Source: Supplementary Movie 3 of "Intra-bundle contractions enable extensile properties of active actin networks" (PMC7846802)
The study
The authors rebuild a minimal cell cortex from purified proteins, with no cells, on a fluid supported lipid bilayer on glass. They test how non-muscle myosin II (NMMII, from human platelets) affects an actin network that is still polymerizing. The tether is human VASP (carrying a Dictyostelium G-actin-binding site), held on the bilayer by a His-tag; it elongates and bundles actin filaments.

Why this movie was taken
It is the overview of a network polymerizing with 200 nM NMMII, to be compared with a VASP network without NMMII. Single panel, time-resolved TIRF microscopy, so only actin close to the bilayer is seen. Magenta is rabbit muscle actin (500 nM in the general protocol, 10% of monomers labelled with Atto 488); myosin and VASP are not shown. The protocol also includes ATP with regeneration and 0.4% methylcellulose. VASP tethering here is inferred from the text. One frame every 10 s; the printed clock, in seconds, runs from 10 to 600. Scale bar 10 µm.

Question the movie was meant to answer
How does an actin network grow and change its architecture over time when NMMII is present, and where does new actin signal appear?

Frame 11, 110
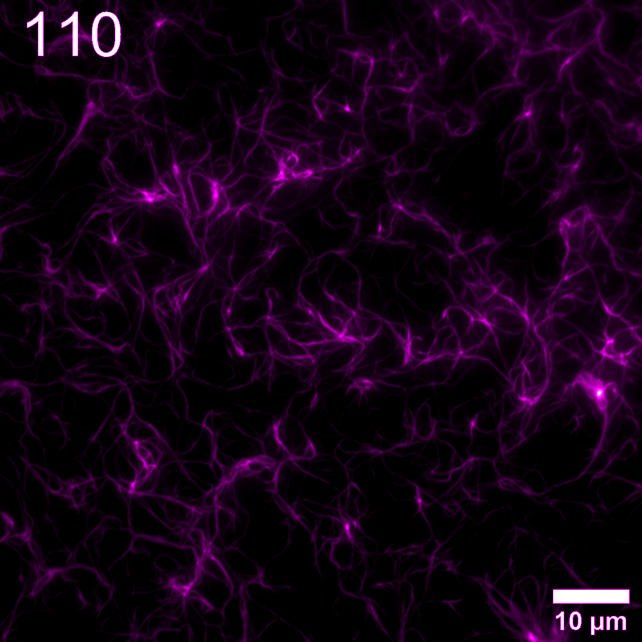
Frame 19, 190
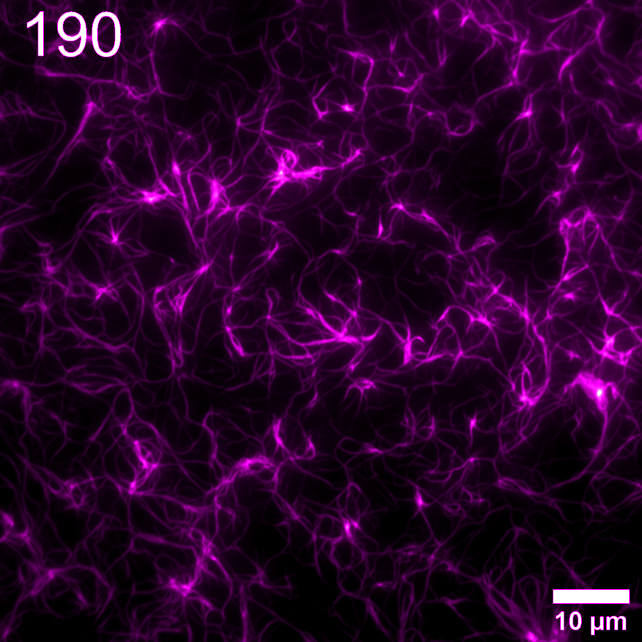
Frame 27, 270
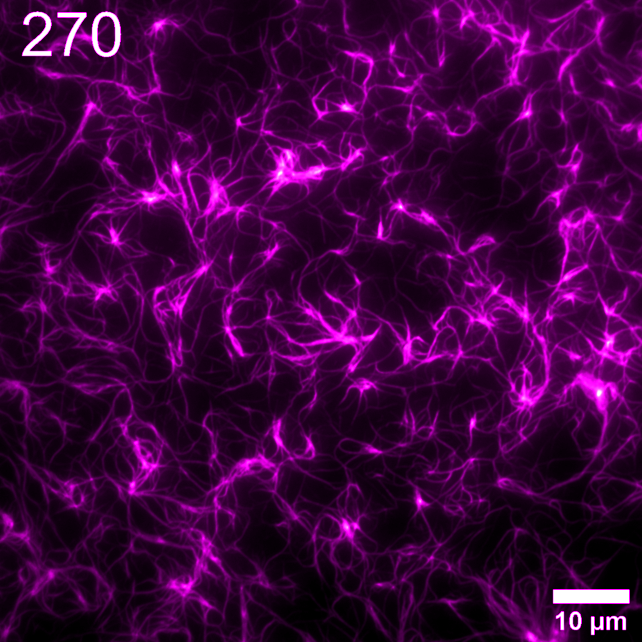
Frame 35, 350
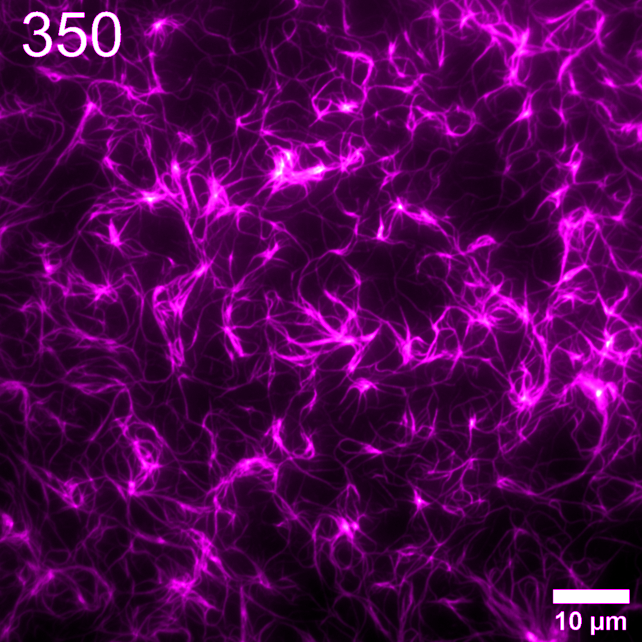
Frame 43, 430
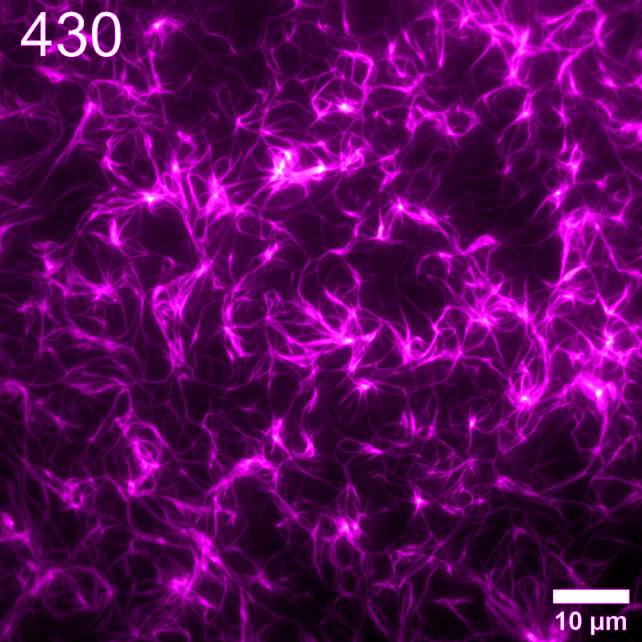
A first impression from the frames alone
Small actin loops have different fates: some fill, at least one reopens, and one stays open throughout. The looped node and the leaf-shaped loop fill in during growth, and the leaf shows a gap again by 590-600. The looped node may also show a hollow again near the end. A ring a few µm across at the upper void edge is visible from early on, thickens along its rim and stays open to 600 in the same bath. Simple accumulation should fill all loops of similar size. Inference: the fate could depend on local myosin, loop size, or whether the filaments in the loop have mixed polarity. Reopening near the plateau hints that compaction may need continued assembly or motor activity.

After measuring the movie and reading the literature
Only narrow actin loops tend to fill
In one recording of a growing actin network with myosin, about a quarter of the narrowest gaps (54 of 216) filled with actin and none of the 67 widest did, and one small gap was seen to close and reopen.

The first reader saw three small actin loops with three fates and asked whether local myosin, size or polarity decides. Mixed fates are real, but the three loops are not comparable and one was misread. The test that would settle cause, many size-matched loops with myosin labelled, cannot be run here.

The ring beside the upper void stays open, its centre/rim ratio rising from 0.20 to 0.41. Its hole is about 2 µm wide; the node is nearer 1.3 µm and the leaf gap about 0.5 µm². The node fills and does not reopen: its lumen falls from 0.42 to 0.05, and the late hollow is another dimple. The leaf does cycle: lost at 110-130 s, wide at 280-390 s (depth 0.27), nearly closed at 400-500 s (0.08), 0.20 over the last five frames. The swing of 30 counts against noise of 4 is real. Opening also occurred during strong growth, so it does not mark exhausted assembly.

Across the recording, size is the strongest correlate of filling: 54/216 loops under 0.9 µm, 7/116 intermediate and 0/67 above 1.5 µm (rho -0.61). Most small loops therefore stay at least partly open. Background subtraction keeps the order, but following each moving gap weakens it: 86/216, 19/116 and 16/67 score closed, rho 0.36. Size is a tendency, not a rule.

Without myosin fewer small loops fill (1/19) or end closed (2/19, p=0.01). All nine S2-sized regions of the myosin field exceed the myosin-free median (0.72-0.92 against 0.68). It remains one field per condition. Reopening is different: 14/216 with myosin against 1/19 without (p=1.0), and 5/23 intermediate loops reopen without it. Motor-driven reopening is thus untested for the leaf and unsupported in general. In the two-colour movie one gap against labelled myosin vanishes while one neighbour stays open: a single pair.

The paper already holds the essentials: a split bundle opening and closing several times (Fig. 3c-f), loss of small pores with myosin (Figs 1d, 2e), clusters about 2 µm wide (Fig. 4e), a bowed split bundle in its model (Fig. 5a), and a motor-bound loop becoming solid (Supp. Fig. 2). With fascin, myosin causes no such swelling (Supp. Fig. 3). Movie S1 is a crop of this same node. What remains new is modest: loop-by-loop size dependence and one gap cycling inside a cluster.

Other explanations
1. Local myosin sets fate at equal size (0.2 as main driver; plausible modifier). For: S4, 1 pair. Against: rim brightness, a weak stand-in for activity, does not predict filling among small loops (rho -0.13, p=0.06; 0.01, p=0.9; 0.06; 0.05). The needed test, many size-matched loops with labelled NMMII, cannot be run on these movies.
2. Blur plus rising haze (0.35 as contributor, 0.1 as whole cause). For: the smallest gaps are near resolution; field median rises 0 to 79; a size trend exists without NMMII. Against: size order survives background subtraction; the leaf gap regains 30 counts while its rim stays bright.
3. Passive shifting of strands and filament growth produce reopening without motors (0.4). For: S2 reopenings, 1/19 and 5/23. Against: the paper reports bundle splitting only with NMMII (Fig. 3 legend). Undecided for the leaf.
4. Saturation or display artefact (<0.05). The leaf maximum is 349 of 510; red alone clips and may have hidden the gap from the reader.
5. Mixed filament polarity: cannot tell; not visible.
6. Reopening signals loss of assembly near the plateau (<0.1): the leaf also opened during strong growth.

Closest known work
Nearest: PMC7846802 (source, opened). Same: bundles split and rejoin, small pores are lost with NMMII, clusters swell at motors. New here: only loop-by-loop size dependence and one gap cycling in a cluster. PMC3545444 (opened, passages): myofilaments buckle, break and compact membrane-bound actin into foci; no polymerizing VASP network or loop fates in the passages read. PMC3388086 (opened, passages): contraction in crosslinked active networks; nothing on loop filling in them. PMC11009352 and PMC13039813 (abstracts only): VASP-actin rings in droplets, no myosin mentioned. None of the searches returned a paper scoring individual loop fates.

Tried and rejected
Fixed-window minimum for the leaf: picked up background, replaced by persistence. S1 as replicate: same recording. Rim intensity as predictor: no consistent effect. Myosin-specific reopening: not supported. A strict size rule: weakened by motion following. Node reopening: different dimple. Regional variation as the cause of the S2/S3 difference: 0 of 9 subfields fall to the S2 median. A check stopped on missing values and was redone as a check.

